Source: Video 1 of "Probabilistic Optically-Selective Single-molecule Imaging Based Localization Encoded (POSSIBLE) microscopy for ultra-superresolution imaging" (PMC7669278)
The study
The author proposes a localization microscopy method that keeps only molecules whose localization precision falls within a preset Gaussian range, and compares it with standard single-molecule localization imaging of influenza hemagglutinin (HA) in mouse NIH3T3 fibroblasts.

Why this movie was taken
It shows the raw camera data, before molecules are identified or filtered. The cells were transiently transfected with Dendra2-HA (HA fused to a photoactivatable fluorescent protein), cultured for 24 h and fixed with PFA, so the cell is not alive. A 405 nm laser randomly activates Dendra2 molecules and a 561 nm laser excites them; emission peaks near 573 nm. EMCCD camera, EM gain 250, 30 Hz. Described as the first 100 of about 10,000 frames, roughly 3.3 s; this file has 98 frames. Single panel, false colour: the bar runs from 0 (black/blue) to 255 (white), apparently pixel intensity. No clock or scale bar is printed.

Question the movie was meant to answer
What does the raw fluorescence signal look like from frame to frame, and where and how often do individual spots appear?

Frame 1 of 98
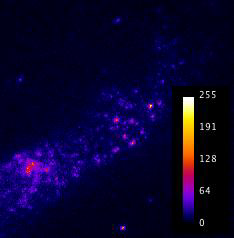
The system is a PFA-fixed NIH3T3 fibroblast carrying influenza hemagglutinin (HA) fused to Dendra2. In living cells, HA is a trimeric transmembrane glycoprotein that passes through the ER and Golgi to the plasma membrane, where other work finds it in clusters from tens of nanometres upward. Fixation has stopped that traffic, so this movie probes the photochemistry of the tag. A 405 nm photon can cleave Dendra2's backbone beside the chromophore, extending its conjugation and switching it irreversibly to a red-emitting form. The 561 nm laser then excites that form until it enters a dark state or bleaches, so each molecule should appear only briefly.

In this first 33 ms or so exposure, a sparse subset of the HA is emitting along an elongated band, probably the cell body and a tapering extension. Several compact spots in the extension stand apart and could be single molecules or a few unresolved ones. At the broader end, emission merges into a dense patch, where active molecules probably overlap; HA-rich membrane, internal Golgi or ER pools, or simply a thicker cell could explain it. A few spots lie outside the band, perhaps HA on membrane remnants or fluorescent contaminants. One frame cannot separate blinking molecules from steady background.

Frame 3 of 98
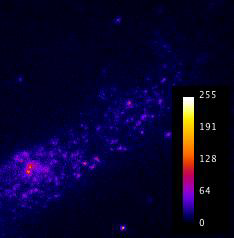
Individual Dendra2-HA emitters are now switching off and on within one to three exposures, roughly 30–100 ms. In the extension, two bright spots from the first frame are gone by the second. The brightest emitter and one neighbour last through frame 2 and are dark by frame 3. Meanwhile a new spot lights up amid the extension, and a small group appears where it joins the cell body. Because PFA holds most HA in place, this is probably turnover among emitters rather than HA moving. Each loss could be bleaching or a reversible dark state; each gain could be fresh photoconversion or a return from the dark.

The dense patch persists while its bright points rearrange, as expected if many blinking molecules overlap on a steadier background. Three spots outside the cell hold their positions and stay lit throughout, which makes contaminants or beads likelier than single Dendra2 molecules, though three frames are few.

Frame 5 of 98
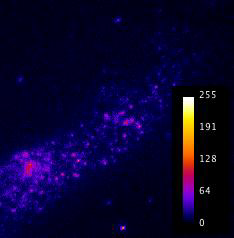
The Dendra2 population keeps turning over, and the active subset in the extension is almost replaced within two exposures. The bright mid-extension emitter of frame 3 has faded by frame 4, when a pair lights up near the extension's far margin; by frame 5 that pair is no longer distinct and a row of emitters has appeared across the middle. Each molecule should activate independently, so this grouping probably reflects locally abundant HA, or chance, rather than coordinated switching. Compression blurs the row, so its molecules cannot be counted.

Just outside the extension, one spot that was faint in frame 2 is modest in frame 3, about twice as bright in frame 4 and nearly gone in frame 5. A single molecule switching on partway through an exposure gives only one intermediate level, so this stepwise climb suggests rapid blinking within exposures or a second Dendra2 at the same place, perhaps in the same HA trimer. The HA could sit on thin membrane or debris, so not every outlying spot is a steady contaminant. The three steady ones still hold position. The dense patch also keeps its bright core, favouring many overlapping emitters or constant background over one long-lived molecule.

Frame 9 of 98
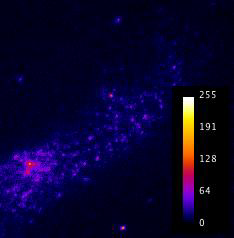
Dendra2 molecules keep turning over across about 130 ms, but one site in the extension now shows repeated emission. The frame 5 row is largely lost by frame 6; in frame 7 a very bright emitter lights up at nearly the position of the row's brightest point, fades to a moderate patch in frame 8 and is not distinct by frame 9. Conversion is irreversible, but red Dendra2 is known to enter reversible dark states, so this could be one molecule returning; a second molecule in the same HA-rich spot is equally plausible, and would fit HA clustering. The frame 7 burst would localize best, since precision improves with photon number.

Not every site is that brief: toward the extension's lower margin, a dimmer one stays visible through frame 8 and is faint in frame 9, suggesting a longer-lived molecule or successive neighbours. A new bright emitter appears at the opposite margin in frame 9. The dense patch's core brightens and dims without disappearing, and the three steady outlying spots remain.

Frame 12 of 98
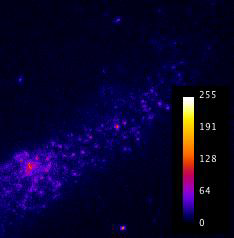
Individual Dendra2-HA molecules now show emission episodes of different length and brightness, a spread that probably reflects chance timing of conversion, dark-state entry and bleaching. The bright emitter at the extension's margin in frame 9 drops to a faint point by frame 10, just as two others flare. One, near the cell body, is bright for a single exposure and no longer distinct in frame 11. The other, farther along, goes from moderate to bright to moderate over frames 9–11 and is lost by frame 12, as if one molecule's on-time straddled exposure boundaries. Both flares fall within a spot width of places lit earlier, in frames 3 and 5, so either those molecules returned from a dark state or another HA tag lies close by. In frame 12 a new peak appears mid-extension where a moderate spot was already lit.

Because photon yield differs so much between exposures, even one molecule's successive localizations would differ in precision.

The extension stays populated, so gains roughly balance losses over 100 ms. The dense core dims in frame 10 and recovers, consistent with overlapping blinkers, while the three outlying spots remain steady.

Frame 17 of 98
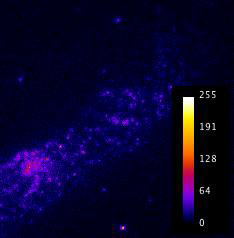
Individual Dendra2-HA sites are now returning to the same place after dark gaps, the clearest sign so far of reversible blinking. Where the extension joins the cell body, a bright emitter appears in frame 13, is faint in frame 14 and dark in frame 15, then returns at the same position in frame 16 and fades in frame 17. The mid-extension peak of frame 12 weakens in frame 13, recovers partly in frames 14 and 15, and is lost by frame 16. Conversion is one-way, so one red molecule probably returned from a dark state: red Dendra2 fused to actin in fixed cells recovers from long dark states in about 85 ms on average (PMC4051587), close to these gaps. A neighbour in an HA cluster, or a second tag in the same trimer, could mimic this. Counting each reappearance as a new molecule would exaggerate clustering.

Other molecules show only one burst: a very bright emitter at the extension's far margin is lit in frame 16 alone. By frame 17 the extension holds mostly moderate emitters, with a group mid-extension too crowded to resolve. The dense core brightens in frames 13 and 16 and dims between, and the three steady outlying spots persist.

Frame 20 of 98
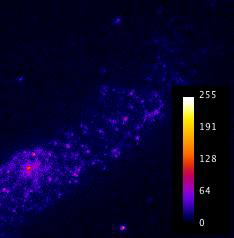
Dendra2 molecules in this interval show emission lasting from a single exposure to about 130 ms. One mid-extension site, part of the unresolved group in frame 17, sharpens into a bright point in frame 18 and holds its position through frame 20. A second, on the upper edge of the dense patch, becomes distinct in frame 18 and stays put through frame 20. Such fixed sites support immobilised HA; each could be one long-lived molecule or neighbours taking turns. By contrast, the brightest emitter in the extension, at the lower margin near the junction, is lit only in frame 19. It flares where brief emitters also appeared in frames 3 and 10, after dark gaps of roughly 0.2–0.3 s. Gaps that long are several times the usual Dendra2 dark time, so different HA tags at one spot are at least as likely as one molecule returning.

Near the extension's far end, bright emission in frames 18–19 gives way in frame 20 to a curved group of moderate emitters. They may trace HA along a membrane edge, but chance activation and compression could also draw this shape.

The dense core stays lit. The three outlying spots remain steady.

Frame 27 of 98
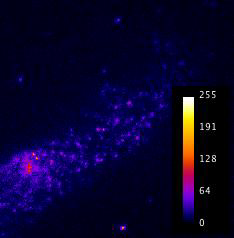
Dendra2-HA emission now recurs at several fixed sites in the extension, while most molecules still have short bursts. Of a mid-extension pair distinct in frames 22–23, one member stays lit at varying brightness through frame 27; the other is lost by frame 24, and in frame 27 a new partner lights up slightly closer. That small offset favours a different HA molecule nearby over the same one returning. A lower-margin site brightens in frame 21, weakens in frame 22 and is faintly lit again in frame 23. Dark-state return or different molecules in one HA-rich patch would explain it. By contrast, an emitter near the junction peaks in frame 26 and is lost by frame 27.

The upper-edge site lit since frame 18 is still visible, about 300 ms later, and gains a bright neighbour in frame 27. That is long for these emitters, so successive HA-Dendra2 molecules or a steady contaminant are plausible.

The curved group of frame 20 breaks up by frame 21, weakening its reading as a membrane outline, though a real edge would also be sampled sparsely. The dense core changes shape from exposure to exposure, but compression blocks shape its outline, so only its persistence is informative.

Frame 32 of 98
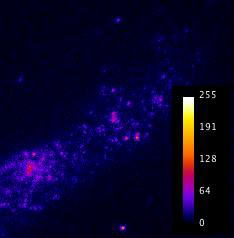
One site near the extension's lower margin now gives the longest bright emission in the extension. Dendra2 there is moderately lit in frame 27, is not distinct in frame 28, and then shines strongly in place through frames 30–32, about 100 ms. A red molecule returning from the dark, or a second HA-Dendra2 in the same patch, could explain this. By frames 31–32 its emission has spread across the margin, as if a close neighbour has switched on too. Another emitter closer to the cell body appears in frame 31 and strengthens in frame 32, so several are probably active close together, as locally abundant HA or chance would allow.

Other molecules are briefer: one at the same margin, nearer the cell body, is lit in frames 29–30 and dark by frame 31. It sits where a weaker emitter flickered in frames 21–23, so that place has now been active twice. Mid-extension, a persistently modest site flares in frame 32, probably as a molecule switches on amid others, though compression hides its shape.

The upper-edge site remains lit about 470 ms after frame 18, while its frame 27 neighbour is gone by frame 28. This persistence makes a single ordinary Dendra2 burst less likely. The dense core peaks in frame 29, then falls back without disappearing.

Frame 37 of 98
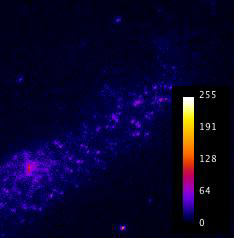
The long-lived site on the dense patch's upper edge has finally switched off: it is bright in frame 33, indistinct by frame 34 and has not returned by frame 37. Its roughly 500 ms of emission therefore ended within about one exposure, which makes the steady contaminant I considered earlier less likely. An unusually long-lived Dendra2, or overlapping emission from HA neighbours, fits better; bleaching and a long dark state remain indistinguishable.

At the lower margin, emission passes from one HA-Dendra2 to another. The bright emitter of frames 30–32 fades sharply in frame 33, and from frame 33 to 35 the peak lies slightly more than one spot width away before it too is lost in frame 36. Fixed HA should not move that far between exposures, so this is probably two close molecules in an HA-rich patch, both lit for part of frames 31–32, and not a single long burst. Moderate emission at the second position in frame 37 could be its return. Mid-extension, the frame 32 flare subsides at once, but a patch persists with shifting bright points, as several molecules alternating in an HA-rich spot would produce.

By frame 37 new emitters light the far end, so activation still replaces losses. The dense core and the three outlying spots persist.

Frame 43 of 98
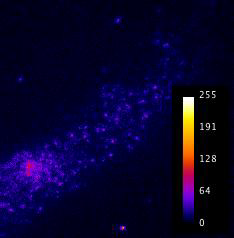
Dendra2-HA molecules now flare at separate places in the extension while other sites recur in place. In frame 38 several emitters light together along the lower margin. Most are lost within one or two exposures, but the one nearest the cell body stays visible in place through frame 40. This grouping probably reflects local HA abundance or chance, as in the frame 5 row. At the far margin, one emitter appears in frame 39, peaks in frame 40 as the extension's brightest, fades in frame 41 and is lost by frame 42, about 100 ms in all.

Two other far-half sites are active for longer. One is lit in frames 37–38, nearly dark in 39 and lit again in 40–41; the other brightens from frame 39 to 41 and fades in 42, at the place of one of the frame 10 flares. Near the junction, an emitter in frame 39 lies where one blinked in frames 13–16. Returns after 0.7–1 s are long for one Dendra2's dark state, so neighbouring HA tags become more plausible.

By frame 43 only moderate emitters remain, still numerous. Faint points also appear beyond the extension's far end, where earlier there was mostly haze; a sparse HA-bearing membrane is one possibility. The dense core dims in frame 42 and recovers.

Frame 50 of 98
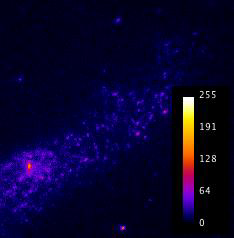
Three Dendra2-HA sites in the extension go dim and brighten again in place here, so recurrence is now a common feature of this fixed cell. Mid-extension, a site that is modest in frame 43 brightens in frame 44, weakens by frame 47, is bright again in frame 48 and then fades through frame 50. On the lower margin, a site bright in frame 48 nearly disappears in frame 49 and returns in frame 50, a gap of about one exposure; it lies where the second emitter of frames 33–35 was. Near the junction, an emitter distinct only in frame 47 lights the place that was active in frames 13, 16 and 39. The one-exposure gap suits a reversible dark state; gaps of 0.3–0.8 s fit HA neighbours, or other tags of one trimer, at least as well.

Other molecules give short bursts: a bright pair in the far half is lit only in frame 45, and another emitter toward the far end peaks in frame 49 and then drops back into a moderate patch.

The faint points beyond the far end have rearranged by frame 50. That turnover supports sparse HA-Dendra2, probably on thin or out-of-focus membrane, over static haze. The dense core dims in frame 49 and regains a compact peak in frame 50, consistent with overlapping blinkers.

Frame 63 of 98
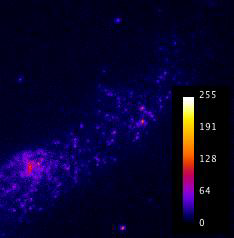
One HA-Dendra2 at the extension's lower margin, toward the cell body, flares in frame 58 as one of the brightest emitters of the whole record, from dark in frame 57; it is less than half as bright in frame 59 and lost by frame 61. Beside it, a second site moderate in frame 54 and dark in 57 brightens over frames 58–59 and is also lost by 61. Farther along that margin, a third site keeps emitting on and off over about 300 ms: it is moderate in frame 50, brighter in 52, faint in 54, bright again with a close neighbour in 57 and modest in 59. Several episodes and a second emitter beside it make an HA-rich patch more plausible than before, though one molecule blinking beside another would look similar.

At the opposite margin, a flare in frames 51–52 is gone by 53. In frame 63 a bright pair stands out in the far half, the lower one where emission was modest in 61.

About 2.1 s in, emitters remain numerous, so conversion and dark-state return still offset losses. The dense core is joined by a second point that comes and goes in place, clear in frames 52, 56, 61 and 63 and weak between, as intermittent emitters there would produce. The three outlying spots persist.

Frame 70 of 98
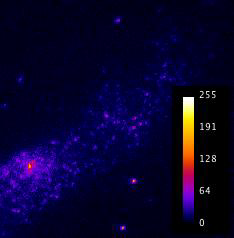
A fluorescent source has switched on outside the cell, well clear of the extension's lower margin, where the background is dark enough to follow it alone. It is absent in frame 67, appears in frame 68, stays well under half its later brightness in frame 69 and jumps to full brightness in frame 70, all in place. A single emitter usually switches in one step, with an intermediate level only when it turns on partway through an exposure, so two dim exposures before the jump suggest rapid blinking or more than one molecule. HA-Dendra2 on shed membrane or debris is plausible, but an intermittent contaminant is not excluded.

Within the extension, the frame 63 pair gives way to a crowded far-half group in frame 64, which thins by frame 65. A bright emitter near the upper margin is lit in frame 66 alone. Two more in frame 67 are lost by frame 68, while a mid-extension site lit in frame 68 is faint in 69 and returns in 70. Beside the dense core, the point that came and went earlier flares in frame 67, is nearly lost in 68 and is visible again in 69, so repeated blinking or several HA tags there fit better than one brief burst.

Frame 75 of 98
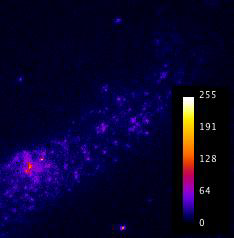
The isolated source outside the cell has switched off. After its frame 70 peak, emission there falls to about 60% in frame 71, holds at that level in frame 72 without moving, then disappears within about one exposure by frame 73. It lasted about five exposures, near 170 ms. The sharp ending looks like a single fluorophore's. The earlier levels are less clear: one molecule blinking within exposures could give them, and so could two tags at one spot, one handing over to the other with both lit in frame 70. An HA trimer can carry up to three Dendra2 tags too close together to separate here. A transient contaminant is still possible, as is a later return.

In mid-extension, a bright emitter appears in frame 71, is not distinct in 72, and is followed by a patch at nearly the same place through frames 73–75. Dark-state return or neighbouring HA molecules could do this; the patch's breadth favours neighbours, though compression blurs it. In the far half, emission persists as its bright points rearrange.

Beside the dense core, a point lit in frames 71–72 drops out in 73 and returns in 74–75, as a reversible blinker would. The three outlying spots persist.

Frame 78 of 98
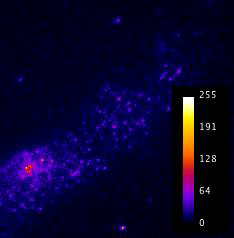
Two neighbouring HA-Dendra2 sites in mid-extension flare one after the other, each reaching its peak in a single exposure. The broad patch of frame 75 gives way in frame 76 to a compact, very bright emitter at nearly the same place, which drops to moderate in frame 77. Just above it, a site that was moderate in frame 76 peaks in frame 77, and neither is distinct by frame 78. Independent blinking explains this staggered timing better than movement, since both sites are lit together in frames 76 and 77. The first flare so close to the patch strengthens the case for locally abundant HA, though one molecule returning from a dark state remains possible.

By frame 78 the mid-extension holds many dimmer emitters, so bright bursts end without emptying the region. Near the far end, a pair in frame 77 grows into a small group in frame 78. Beside the dense core, the blinking point weakens through frame 77 and is clearer again in frame 78. The core and the three outlying spots persist.

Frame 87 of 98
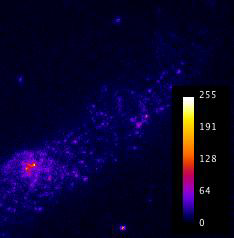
HA-Dendra2 in the extension is showing two kinds of emission side by side: single bursts at scattered places and lasting emission at fixed sites. Near the junction, an emitter flares in frame 82 alone, among the brightest of the interval. In the middle of the extension, three compact emitters are brightest in turn, one each in frames 83, 84 and 85, at clearly separate positions. Because PFA holds HA in place, these are probably different molecules switching independently, not one moving. The frame 84 emitter lies where the frame 76 flare was, so that place is again active about 270 ms later.

Farther along, on the lower margin, a site flares in frame 83, stays bright in frame 84 and remains visible in place at lower intensity in frames 85–87, over about 130 ms. Neighbours light on either side of it by frame 85, which favours locally abundant HA, though one blinking molecule beside others is possible. Near the far end, one member of the frame 78 group remains visible in place through frame 87, about 300 ms, as a long-lived Dendra2 or successive neighbours would.

Mid-extension is less populated by frame 87, probably an ordinary fluctuation in the active subset. The point beside the dense core, distinct in frames 81–84, is lost by then, while the core and three outlying spots persist.

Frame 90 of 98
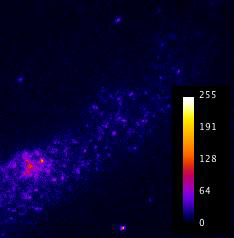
HA-Dendra2 activity in the extension shifts quickly from one set of molecules to another. The lower-margin emitters of frame 87 fade to a modest patch in frame 88, while two others flare. One, near the junction, rises in place from a moderate site and is modest again by frame 89; it lies where the frame 82 burst was, 200 ms earlier, so a returning molecule or a second HA tag at that spot is likely. The other, amid a small group at the upper side of mid-extension, stays visible but dimmer in frame 89 and has faded by frame 90. Independent switching explains these opposite changes.

Two close mid-extension neighbours overlap in time: one is lit in frames 88–89, the other in 89–90. Their slight separation favours two HA molecules over one returning. Near the far end, the long-lived site has now lasted about 400 ms, making successive neighbours more plausible than before.

The dense core dims in frame 88 and recovers in 89. Beside it, a modest point in frame 88 weakens in 89 and is bright in 90, as a blinking emitter would be. The three outlying spots persist.

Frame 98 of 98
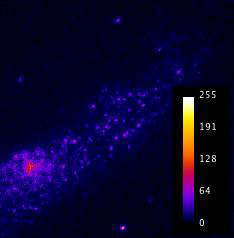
HA-Dendra2 is still cycling between dark and emitting states as the record ends. The brightest flare of these frames, in the extension's far half, is lit in frame 96 alone; it lies where emitters shone in frames 38 and 63–64. Dark gaps of about a second are long for one Dendra2, so another tag in the same HA-rich spot or trimer is likelier. Near the junction, a site lit moderately in frames 90–91 is dark in 93–94, returns strongly at nearly the same place in frame 95 and is lost by 96. A red molecule leaving a dark state or a close HA neighbour fits. Beside it, the site of the frame 82 and 88 flares lights again in frame 95 and stays lit through 98. By contrast, a molecule on the lower margin is the extension's brightest in frame 97 and is gone by 98.

The far-end site tracked since frame 78 now spans about 670 ms, so successive HA neighbours, or a contaminant, look likelier than one ordinary Dendra2. The point beside the dense core weakens after frame 94. The core itself is now about 15% brighter than at 1–2 s, perhaps because more converted molecules overlap there, though a slight local focus change could contribute. The three outlying spots persist.

After about 3.3 s the extension remains well populated, so these frames show turnover without obvious depletion of the HA-Dendra2 pool.

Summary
The fixed NIH3T3 fibroblast holds Dendra2-HA in place: emitters keep their positions while lit, so the changes over 3.3 s are probably photochemistry rather than HA traffic. Light at 405 nm irreversibly converts Dendra2 to a red form. Light at 561 nm excites that form until it enters a dark state or bleaches. At any moment a sparse subset emits along the tapering extension, while emission overlaps in the dense patch at the cell body.

Most bright bursts lasted one to three exposures (about 30–100 ms), and the active subset was largely replaced within 0.1 s. Some sites lasted longer: one on the dense patch's upper edge was lit for about 0.5 s (0.57–1.07 s) before switching off within one exposure. Others went dark and returned in place, as near the junction at 0.4 and 0.5 s, and at the lower margin at about 0.07, 0.3 and 0.6 s. A source outside the cell emitted at 2.2–2.4 s, then vanished within about one exposure. The dense core never disappeared and brightened by about 15% between 1–2 s and the end. The extension's mean brightness fell only about 6%, mostly early, and its spot count did not decline steadily, so there was no obvious depletion.

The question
The movie shows the raw signal clearly but answers "where and how often" only partly. Spots are compact, vary widely in brightness and lie mostly in the extension, as frames 1, 37 and 98 show. The author reports an average of 17.3 single molecules per frame, and 1.45 after filtering; including faint spots, roughly 25 can be picked out in the extension in each frame, but only a few are bright. Single-exposure flares (frames 58, 82 and 96) include some of the brightest. Frames 13–16, 38–64 and 82–98 show recurrence at fixed sites.

True activation rates cannot be read: a returning molecule looks like a new neighbour, the dense patch is unresolved, and compression blurs groups. With no scale bar, spot density per area is also unavailable. Different burst brightnesses suggest different localization precision, but precision is not measured here.

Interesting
1. Extension sites emit repeatedly. Spots reappear at the same place about four to eight times more often than at nearby positions for gaps of roughly 0.1–0.7 s, and still about threefold or more after 1.4 s. In fixed cells, red Dendra2-actin recovers from long dark states in about 85 ms, and bleaches about as readily as it blinks off (PMC4051587). Blinking can therefore explain the short gaps, but the long ones suggest several tags at one place, as in an HA trimer or cluster. At the lower margin, emission also passed between two close emitters (frames 30–35). I am confident of the recurrence and moderately confident of locally abundant HA; fixed background structure is not excluded. Blinking measured on sparse, immobilised Dendra2 in the same medium, then used to correct the full 10,000-frame data, would test it.

2. The cell-body patch keeps a bright core throughout (frames 1–98). It could be a Golgi or ER pool, HA-rich surface membrane, a thicker region or autofluorescence. Persistence is clear; its identity is a guess. In the companion movie, the author's filter marks this core as a molecule in frames 12 and 70, so crowded emission may pass as a single emitter. Golgi and ER markers, optical sectioning or TIRF, and untransfected cells would help.

3. HA may lie outside the obvious cell outline. One isolated source switched on in steps and off abruptly (frames 68–73), another was briefly lit beside the extension (frames 2–4), and faint points beyond the far end rearranged (frames 40–50). Thin protrusions or shed membrane are possible; I have low to moderate confidence, since contaminants can blink. A membrane dye, anti-HA labelling and untransfected controls would test this. The three steady spots are more likely contaminants or beads.

